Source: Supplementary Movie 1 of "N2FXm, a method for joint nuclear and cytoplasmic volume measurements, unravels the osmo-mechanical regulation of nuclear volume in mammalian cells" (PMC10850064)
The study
The authors develop N2FXm, a fluorescence exclusion microscopy method that measures nuclear and cytoplasmic volume together in living adherent human cells, and use it to study how the two volumes are related.

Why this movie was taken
It is an example of how volume curves are made for one cell in a long recording of unsynchronised, untreated RPE1 cells. Cells lie in an 18 µm high microfluidic chamber filled with Texas Red dextran (red), which they do not take up; lost red signal reports cell volume. GFP-NES (green) fills the cytoplasm but is excluded from the nucleus; H2B-BFP (blue) marks the nucleus. Black discs are pillars holding up the chamber roof. The left panel is the merged widefield image (10x objective), with a white outline marking the area measured for the followed cell. The right panels plot its cell volume (top) and nuclear volume (bottom), in µm³, as time advances. The printed clock runs from -120 to 1750 min, about 10 min per frame. Scale bar 100 µm.

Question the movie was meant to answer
How do the volumes of a single cell and of its nucleus change over a long recording?

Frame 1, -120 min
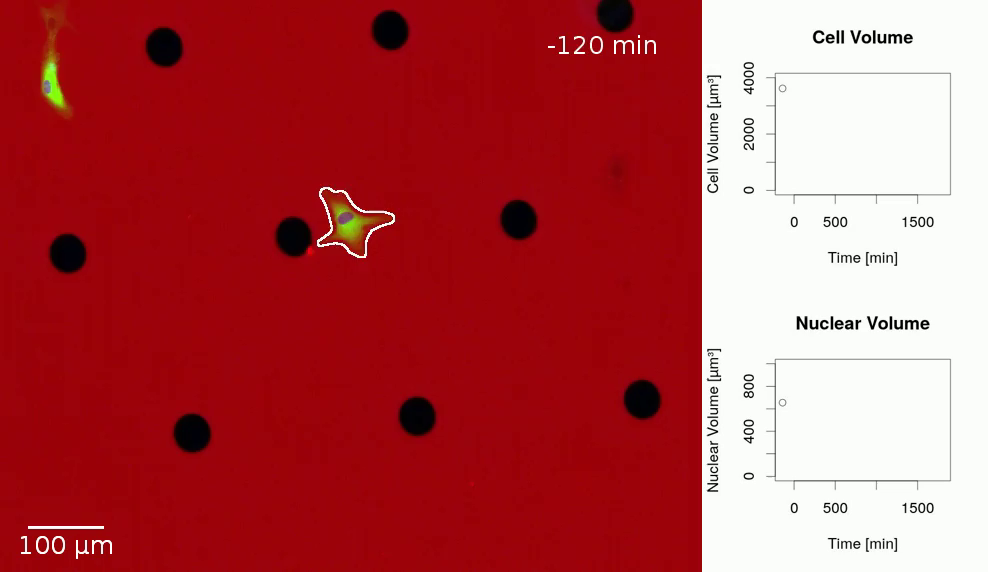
An RPE1 cell, a human retinal epithelial line, grows by making protein and other macromolecules and taking up the water that follows osmotically. Its nucleus is thought to settle where osmotic pressures balance across a water-permeable envelope, set largely by proteins and other large molecules held on each side. In many cell types this keeps the nucleus a fairly constant fraction of cell volume, and the recording can test how closely the two stay coupled in one cell as it grows and, if it divides, through mitosis. The cell excludes dextran, so lost Texas Red signal reports its volume. GFP-NES is exported from the nucleus, and H2B-BFP marks the chromatin.

The followed cell is in interphase: it is spread and adherent, with several pointed protrusions, and its compact oval nucleus holds H2B. The sparse surroundings leave it free to spread and migrate, and only one clearly labelled neighbour lies nearby, elongated and with stronger GFP-NES. The first measurements are about 3,600 µm³ for the cell and 650 µm³ for the nucleus, so the nucleus fills roughly 18% of the cell. That size would suit a cell well into its growth, but one time point cannot establish its cycle stage.

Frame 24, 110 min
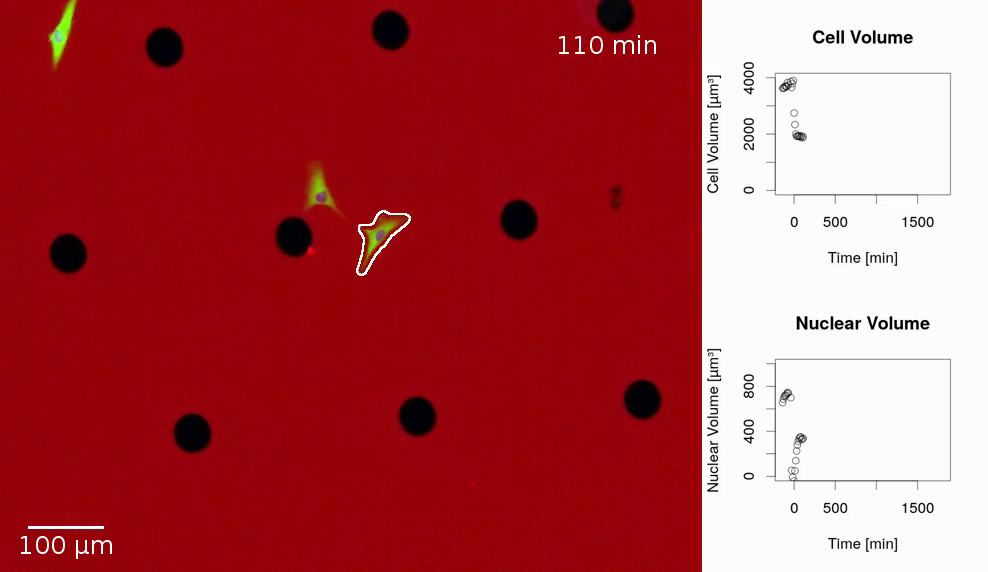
The cell has divided, so at the start it was late in its cycle, probably in G2. It grew to about 3,900 µm³ and its nucleus to about 740 µm³ before it pulled in its protrusions and rounded up for mitosis. At -30 min GFP-NES floods the chromatin region and the nuclear reading falls to near zero, as expected if the envelope broke down, so the nucleus ceased to exist as a compartment rather than shrinking.

The two chromatin masses are already parting at 0 min and two rounded daughters are distinct by 10; by 70 min both have respread, with a thin strand, probably the intercellular bridge, stretching between them and fading by 110. The followed daughter holds about 1,900 µm³, half the mother's volume, as partition predicts. The higher readings at 0 and 10 min come from an outline that already cuts the touching pair in two, so they probably include signal from the sister. GFP-NES is excluded from the chromatin again by 30 min, and the nucleus refills to about 340–350 µm³ by 70–80 min while cell volume stays flat. That suggests the re-formed envelope resumed transport, with import of proteins drawing in water from the cytoplasm. The nucleus now fills about 18% of the cell, close to the mother's 18–20%.

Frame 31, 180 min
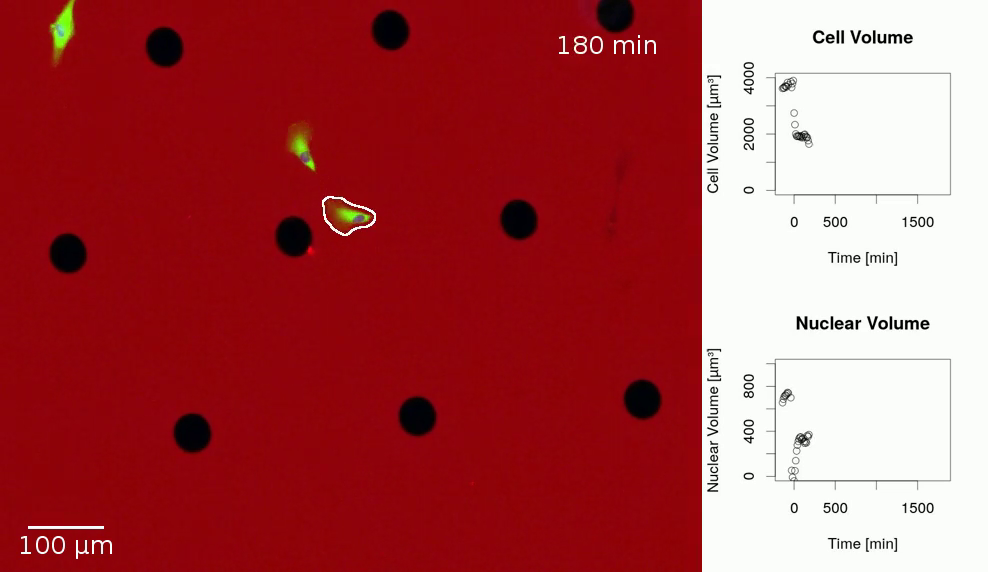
The daughters have gone from respreading to migrating, each with a front and a rear. By 140 min the followed daughter has pulled in its long tail and lies across its old axis. By 180 min it has a broad front with weak GFP-NES, probably a thin lamella, and its nucleus sits toward the opposite end. That end is probably the rear, retracted by actomyosin. Its sister moves away with a similar fan and a tapered tail, whose tip stays close to the followed cell until about 150 min.

Cell volume stays near 1,900 µm³ until 160 min, then drops to about 1,640 by 180 min, while the nuclear reading dips to about 300 and recovers to roughly 370 µm³. The nucleus therefore reads about 22% of the cell. Other adherent cells lose water and ions when they spread quickly (PMC9090331), but this daughter's outlined area falls slightly, from about 2,050 to 1,900 µm², so fast net spreading does not explain the drop; rapid extension of the front alone still might. Simple osmotic water loss should also shrink the nucleus, and a thin lamella displaces little dextran, so two low points cannot yet establish real shrinkage or uncoupling.

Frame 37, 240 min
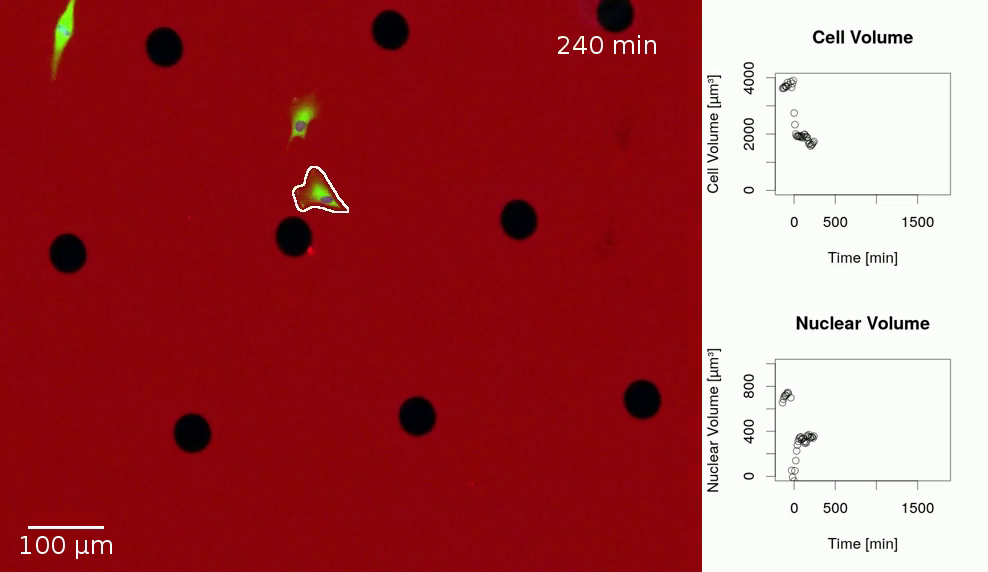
The followed daughter is crawling persistently, protruding at a broad, thin front while its nucleus and rear are drawn along behind. Its nucleus travels roughly 50 µm in the hour. The tail stretches until about 220 min, then shortens as the front widens, as expected if rear adhesions release and actomyosin pulls the rear in. By 240 min the front has split into two lobes, perhaps competing protrusions before a turn. The sister also keeps moving and has reoriented, with its tail now on a different side.

Cell volume bottoms out near 1,600 µm³ around 200 min and partly recovers to about 1,700, so the dip lasts beyond the two points noted earlier. The nucleus stays near 350 µm³, about 20–22% of the cell. A reversible water loss is possible, but a proportional nuclear shrinkage of some 50 µm³ could hide in the scatter, and thin edges may still bias the cell reading. There is no clear net growth yet.

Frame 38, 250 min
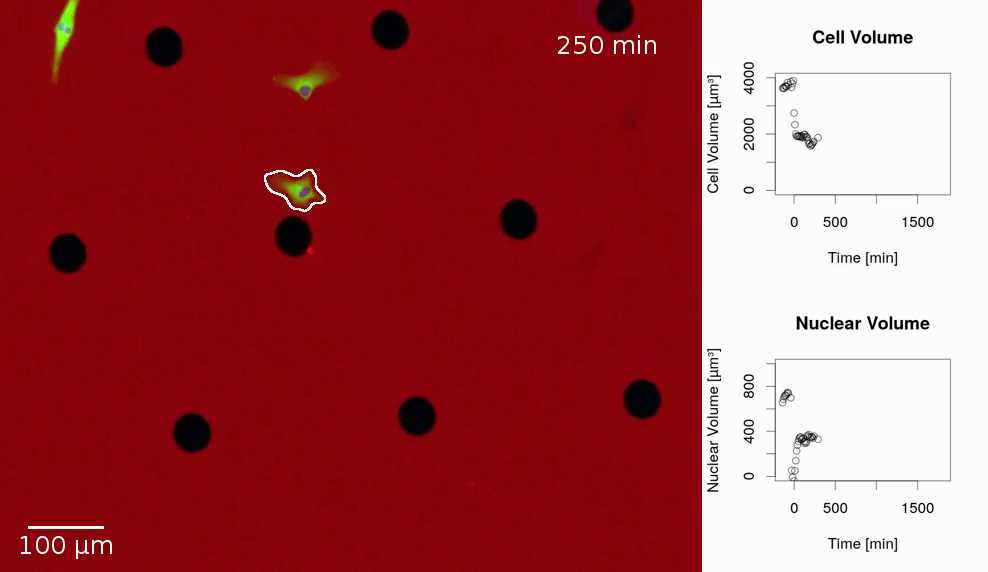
The followed daughter regains the volume it lost during its fast crawl while its nucleus stays about the same size. Its cell volume rises from about 1,700 to 1,870 µm³, close to its post-division level, with the nucleus near 330 µm³. The nucleus therefore fills about 18% of the cell again, down from 20–22%. The dip was transient, whether from water and ion loss later reversed or from under-measured thin edges. One point cannot separate recovery from early growth.

The new point is plotted near 295 min, about 45 min after the previous one, so the clock, which advances only 10, probably misses some 35 min of imaging. The movements fit this: the sister's nucleus shifts nearly 50 µm, which is implausibly fast for 10 min but ordinary for 45.

Over that interval, the followed daughter pulls in its pointed rear and extends one lobe farther, probably resolving the front competition. The sister crawls away behind a broad, arc-shaped front.

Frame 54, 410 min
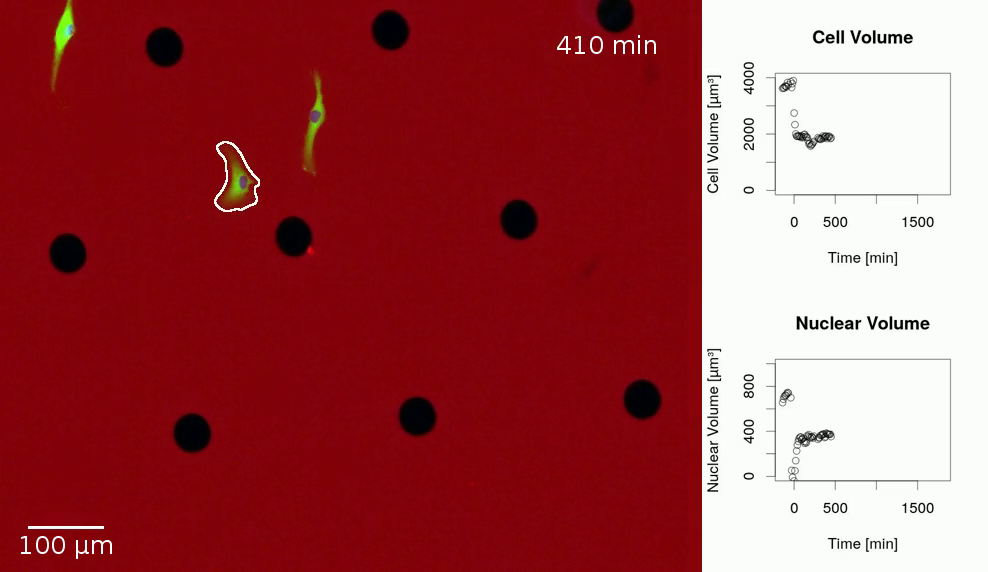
The followed daughter holds its volume nearly constant while remodelling its shape, so the regained volume persists. Cell volume stays near 1,850–1,900 µm³, about its post-division size, and the nucleus edges up from roughly 330 to 360–380 µm³, about 19–20% of the cell. That small nuclear rise barely exceeds the scatter, and the cell shows no clear net growth since division, perhaps a slow early G1. By 330 min it again has a broad front and a long tail, yet volume does not drop, so this shape alone probably does not explain the earlier dip.

The daughter advances until about 360 min, then its nucleus slows as the tail retracts and the front spreads into two opposed lobes. Competing protrusions have probably weakened its polarity, with actomyosin pulling in the rear. The sister becomes spindle-shaped, extends what was its trailing side, and its nucleus heads back that way, a probable reversal of polarity.

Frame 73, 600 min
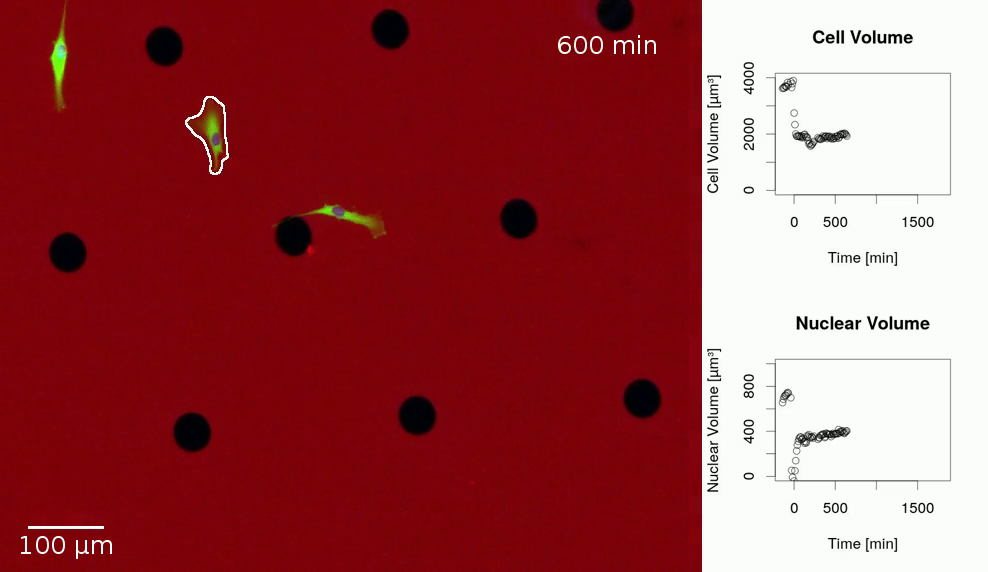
The followed daughter may now be starting slow interphase growth, its nucleus enlarging alongside it. Cell volume creeps from about 1,850–1,900 to 1,950–2,000 µm³ and nuclear volume from about 360–380 to 400 µm³, keeping the nucleus near 20% of the cell. The cell rise is only slightly above the scatter, but the slow nuclear climb has now lasted several hours. Probably both compartments gain macromolecules and water together, with nuclear import keeping pace with synthesis.

The daughter has also settled the competition between its opposed lobes. One becomes the front and the other stretches into a tail by 570 min, which mostly retracts by 600 min. Volume does not dip through this cycle either, further weakening the idea that elongation alone caused the earlier loss.

The sister's reversal is confirmed: it retracts its former end, fans out in the new direction, then turns past a pillar, with its nucleus travelling roughly 130 µm and a thin tail trailing behind.

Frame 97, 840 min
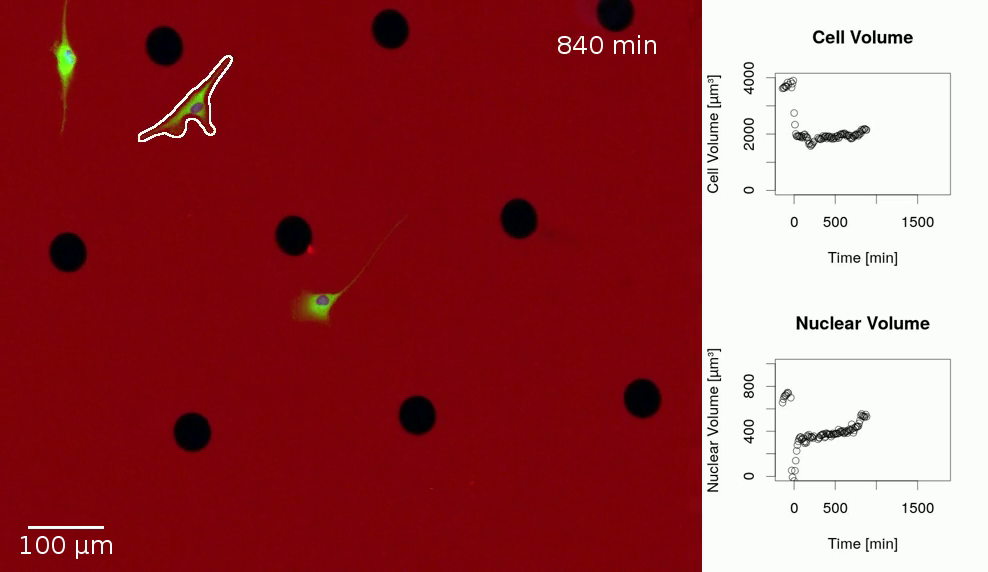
The followed daughter's nucleus now grows faster than the cell, so the two volumes are no longer strictly proportional. Nuclear volume creeps from about 400 to 440–450 µm³ until roughly 740 min, then climbs to about 540–555 by 770–780 min and stays near 530–550. Cell volume slips to about 1,850 µm³ near 650 min, then rises to about 2,150, so the nucleus goes from about 20% to 25% of the cell. S-phase entry or increased nuclear import could drive this, but no cycle marker confirms either. The jump also coincides with the cell narrowing, from about 3,000 to 2,450 µm² of spread area, so a change in local thickness could bias the nuclear reading. However, the cell regains most of that area by 840 min with its nuclear reading still high, so thickness alone explains it poorly.

The daughter retracts its tail between 720 and 760 min, then stretches along a new axis between opposed protrusions, while its nucleus advances little. Its sister forks its front by 660 min, frees the tail caught at the pillar by 690 and crawls off behind one arm. The abandoned arm stays anchored and is drawn out into a fibre about 140 µm long, probably because that adhesion fails to release.

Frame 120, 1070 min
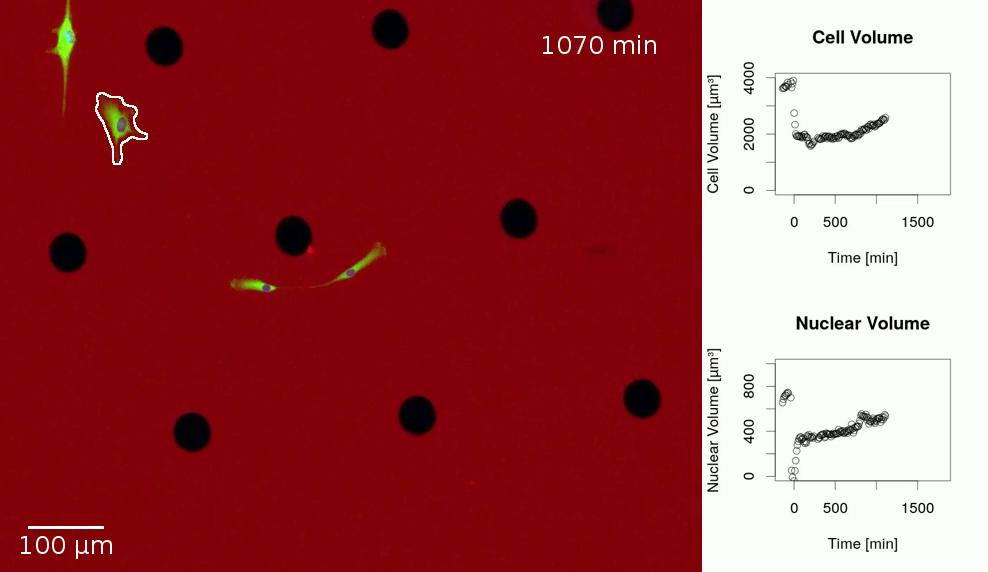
The followed daughter has entered sustained growth. Its cell volume climbs from about 2,150 to 2,550 µm³ through tail extension, retraction and respreading, so shape alone is unlikely to explain the rise. Its nucleus falls from about 540 to 480 µm³ as the cell draws in its long arm and reforms a broad front, then returns to roughly 500–540, or about 20–21% of the cell. The earlier nuclear plateau therefore did not hold: part of that jump was a temporary overshoot or a thickness bias, although the nucleus stays larger than before it. Macromolecule synthesis with matching nuclear import probably restores the ratio, but the cycle phase remains unknown.

The sister divides first, rounding up by 980–990 min and forming two daughters by 1000, about 17.5 h after its own birth if the imaging gaps are counted. Its long fibre shortens during rounding as the far tip lets go and draws in, from about 160 to 85 µm, but still tethers the cell. By 1030 one daughter has spread along the fibre that remains, as other cells do along retraction fibres that guide respreading (PMC7614879). A thin strand, perhaps the intercellular bridge, still links the daughters at 1070 min. The followed cell has not divided, so these sisters' cycles differ in length.

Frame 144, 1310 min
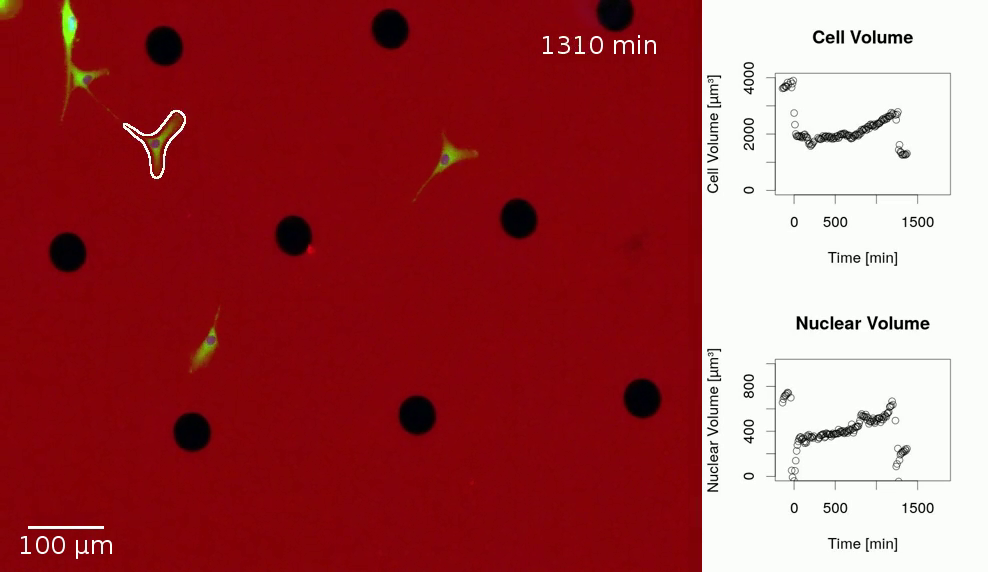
The followed cell completes its cycle and divides, at a smaller size than its mother. Its volume reaches about 2,750 µm³, against roughly 3,900 for the mother, so it grew only about 1.4-fold since birth rather than doubling. Its nucleus swells from about 540 to 660 µm³ by 1150 min, while the cell is still spread, reaching about 24% of cell volume. The mother's nucleus also enlarged just before its mitosis, so G2 nuclear growth is likely, but no cycle marker confirms it.

The nuclear reading collapses by 1180 min as before, presumably at envelope breakdown, and the cell rounds by 1190, keeping two short protrusions that it draws in by 1200. Two daughters are distinct along that protrusion axis by 1210. The followed daughter settles near 1,300 µm³, about half, and its nucleus refills to roughly 240 µm³, restoring 18–19%. Mitosis thus appears to reset the ratio. A thin strand, probably the intercellular bridge, still links the daughters at 1310 min as the followed one spreads three arms.

Counting the imaging gaps, this cycle lasted about 21 h, some 3–4 h longer than its sister's. The sister's daughters lose their own strand by 1100 and crawl apart.

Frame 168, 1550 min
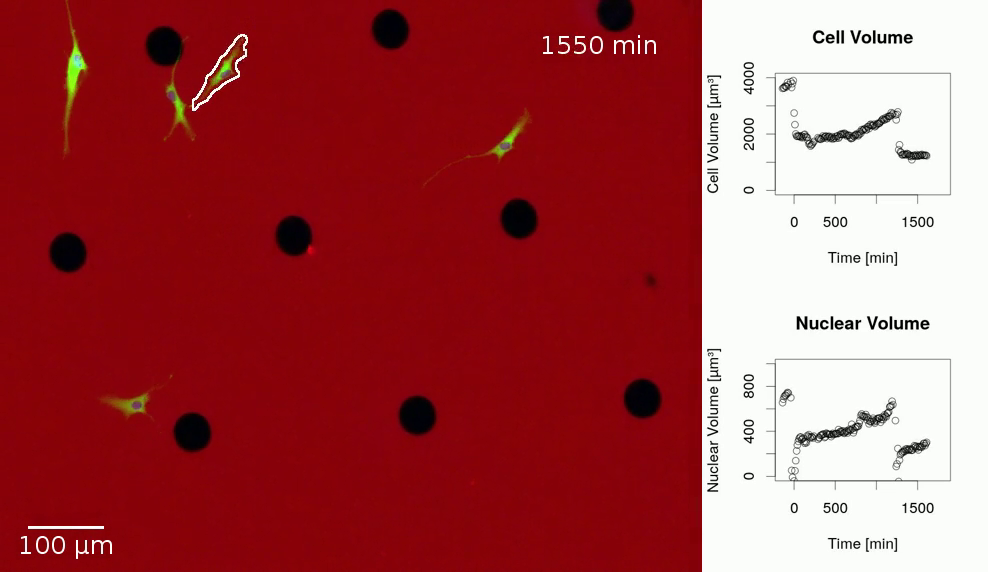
The followed daughter is in a post-division pause in cell growth, yet its nucleus keeps enlarging. Cell volume stays near 1,250 µm³; one low point at 1370 min arises because the measured outline leaves out the thin tail. Nuclear volume climbs gradually from about 240 to 260 µm³ by 1490 and reads near 295 over the last hour, taking the nucleus from 18–19% to roughly 24% of the cell. The 18–19% after this mitosis was therefore a passing value rather than a stable reset. The nucleus is probably still importing proteins and drawing in water, so cytoplasm may give up volume to it. The previous generation showed a similar flat cell volume after birth, but its nucleus stayed near 20% for hours.

The strand between the daughters thins and is gone by 1360 min, which suggests abscission if it was the intercellular bridge. The followed daughter draws in one of its three arms, makes the one facing its sister into a tail and crawls along the third, carrying its nucleus about 130 µm. That tail stretches until 1430 min and then retracts without any sustained volume loss. Its new sister stays attached to the strongly labelled neighbour by a strand until it parts by 1470, then turns and passes close behind the followed cell.

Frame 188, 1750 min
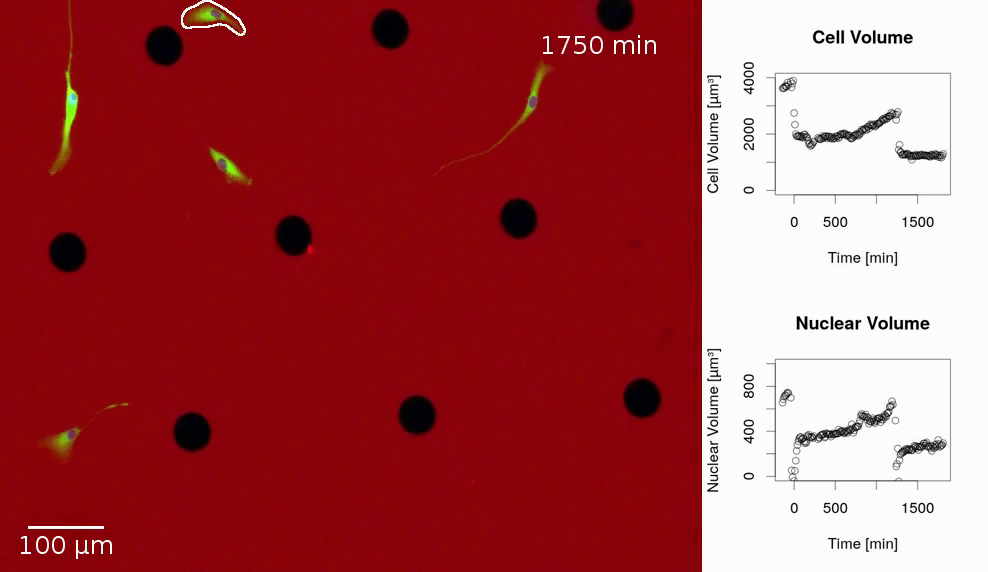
The followed daughter is still in its post-division growth pause, and its nucleus has now levelled off too. Cell volume stays near 1,250 µm³. Nuclear volume slips back from about 295 to 255 µm³ by 1560–1610 min, then averages 270–280 with wide scatter, leaving the nucleus at about 21–23% of the cell. The high readings just before 1550 therefore did not hold. Nuclear import and export have probably come close to balance, so the earlier climb looks more like slow post-mitotic refilling than continuous nuclear growth. About nine hours after division the cell has gained almost nothing, much as its mother did, so a long flat phase precedes growth in the mother and may be repeating here; what holds it back is unknown.

The daughter shortens by 1620 min, fans out a new front, then reorients at the field edge, which it touches from about 1680, so clipping could add error to the last points. Its sister loses one of two competing front arms and crawls roughly 110 µm. The sister's anchored tail stretches until 1680 min, lets go by 1690 and is almost fully drawn in by 1730, probably because rear adhesions gave way under actomyosin tension.

